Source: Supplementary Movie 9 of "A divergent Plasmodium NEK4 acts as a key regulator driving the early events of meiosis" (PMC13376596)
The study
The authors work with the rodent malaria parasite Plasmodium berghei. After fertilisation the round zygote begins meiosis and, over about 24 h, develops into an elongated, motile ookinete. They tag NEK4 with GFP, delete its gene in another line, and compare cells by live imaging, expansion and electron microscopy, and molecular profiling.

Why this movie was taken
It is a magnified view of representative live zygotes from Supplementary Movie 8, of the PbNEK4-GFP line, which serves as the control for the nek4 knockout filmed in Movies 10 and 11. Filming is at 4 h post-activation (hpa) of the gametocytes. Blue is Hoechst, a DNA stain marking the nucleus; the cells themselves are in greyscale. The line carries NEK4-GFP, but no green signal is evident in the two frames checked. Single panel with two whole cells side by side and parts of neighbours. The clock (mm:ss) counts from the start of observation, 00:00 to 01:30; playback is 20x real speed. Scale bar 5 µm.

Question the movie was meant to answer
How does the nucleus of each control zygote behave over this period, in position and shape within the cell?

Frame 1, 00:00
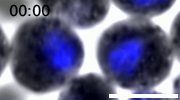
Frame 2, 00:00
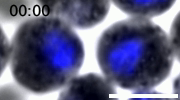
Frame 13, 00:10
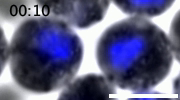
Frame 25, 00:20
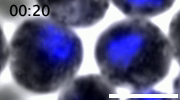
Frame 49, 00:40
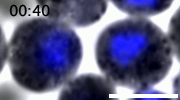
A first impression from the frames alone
Nucleus orbits the cell centre in one sense and keeps its flatter flank toward the cell interior. The frames show the Hoechst mass travelling around the periphery from one side of a round, stationary cell, past the top, to the opposite side. The notes measure about 140° in 90 s. From 00:10 on, its straighter flank turns with it and keeps facing roughly inward (compare 00:10, 01:10, 01:20). The broad cytoplasmic texture does not turn in plane with it. Fission yeast horsetail nuclei are known to oscillate back and forth, so a one-way orbit with a fixed inner face is a different pattern. I infer that the nucleus either slides along the cortex or is pulled from a fixed pole. A whole-cell roll about an oblique axis is not excluded.

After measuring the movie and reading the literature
Malaria zygote nucleus swings around its cell
In one malaria parasite zygote the nucleus swings about 140 degrees around the cell centre in 90 seconds with its flatter side inward, but the source paper already shows such nuclear movement, only one other cell we tracked made so long a swing, and it then turned back.

First, what could not be tested: there is no 3D view, no MTOC or surface mark in this cell, and no inhibitor, so cause is inferred throughout.

The nucleus of the right-hand zygote does swing. In ten real images 10 s apart it turns 139 degrees about the cell centre, eight of nine steps in the same sense, and 157 degrees in Movie 8. 'Orbit' flatters it: the centroid stays within 0.42 of a cell radius and covers 2.4 um. Its longest straight edge stays within 24 degrees of inward from 00:10 on and turns with it, better than shuffled orientations. The outline stays still and granules show no matching in-plane turn, but that test is weak and blind to an oblique roll.

Is this a different pattern from oscillation? The counts do not carry that. One of 12 off-centre nuclei in Movie 8 makes such an arc, this one; 1 of 15 in Movie 4 does; 0 of 11 in the knockout. The Movie 4 example, apparently the Movie 5 cell, later turns back. The neighbour in Movie 9 turns 168 degrees in total for 6 net. With random directions, one of sixteen cells would travel this far in 27% of cases. Against my reading, steps are directionally correlated here (0.41) and in 5 of 15 Movie 4 cells (above 0.3), so the movement is more persistent than a random walk.

The inward straight side is not shown to depend on movement: 49% of control and 54% of knockout frames have it, chance 25%. Still, this is the only control nucleus with it in all ten frames. I infer that a nucleus against a curved cell edge commonly shows its straighter side to the interior.

The best explanation is the paper's. A microtubule-organising centre leads the nucleus, seen in one EB1-GFP cell (Fig. 2b), while the apical crescent remains largely still, from which the authors exclude whole-cell rotation. Fig. 2d draws a two-way arc, and Fig. 6 draws towing with dynein as a question. One caution: in Movie 3 the crescent also shifts late. Supplementary Fig. 5 places DHC3 around the nucleus but has no movement data, and the requested dynein test was deferred.

Unidirectional nuclear rotation is known in mouse meiotic prophase, where the nucleus spins in place. What the paper leaves unmeasured is arc length, sense and flank angle; here that amounts to one cell, plus one arc elsewhere.

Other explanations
1) A distinct, persistent one-way orbit with a fixed inner face: about 7%. For: 8 of 9 steps in one sense, step correlation 0.41, flank follows the nucleus. Against: 2 long arcs among about 27 tracked control cells with usable angles or fewer, the longer record reverses; with random step directions p=0.019 for this cell, 0.27 for at least one of 16, and a persistent walk would make it less surprising still. 2) Whole-cell roll about an oblique axis: about 13%. For: 2D only, granules decorrelate; in Movie 3 the peripheral crescent also shifts late, from about 46 to 17 deg, while the nucleus turns the opposite way on screen. Against: no in-plane granule rotation, crescent stationary in Movie 5. 3) Segmentation, drift or display artefact: about 3%; survives centre jitter and re-measurement in Movie 8. Remainder: a mixture.

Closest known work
Nearest: PMC13376596 (opened, source): same movement, proposed towing, stationary crescent; left as new is only a measured arc length, sense and flank angle in one cell. PMC12776498 (opened, preprint): same statements. PMC4263375 (opened): 'unidirectional rotation of the entire nucleus' in mouse meiotic prophase, microtubule dependent, MTOC stationary; the nucleus spins in place there and travels round the cell here. PMC9140367 (opened, review): Drosophila nuclear rotations and fission yeast horsetail; other organisms and geometry. Christophorou 2015 (cited in the preprint and review) not opened. PMC11252379: abstract opening only.

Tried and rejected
Granule rotation by polar cross-correlation: no in-plane turn, weak correlations. Flat inner side as a signature of orbiting: not supported, pooled knockout frames show it as often, although this cell is the most consistent control. Flank metric in Movie 5 uninformative. Automatic MTOC tracking in Movie 5 locked on a static spot and is not used. Two scripts failed on a library argument and were rerun. Angles of nuclei near the cell centre discarded (Movie 8 cells 8, 10, 22, 6; Movie 4 cell c; most windows of i and j). My earlier draft said 14 of 15 Movie 4 nuclei move back and forth or stay; the correct count for small net turns is 13 of 15.

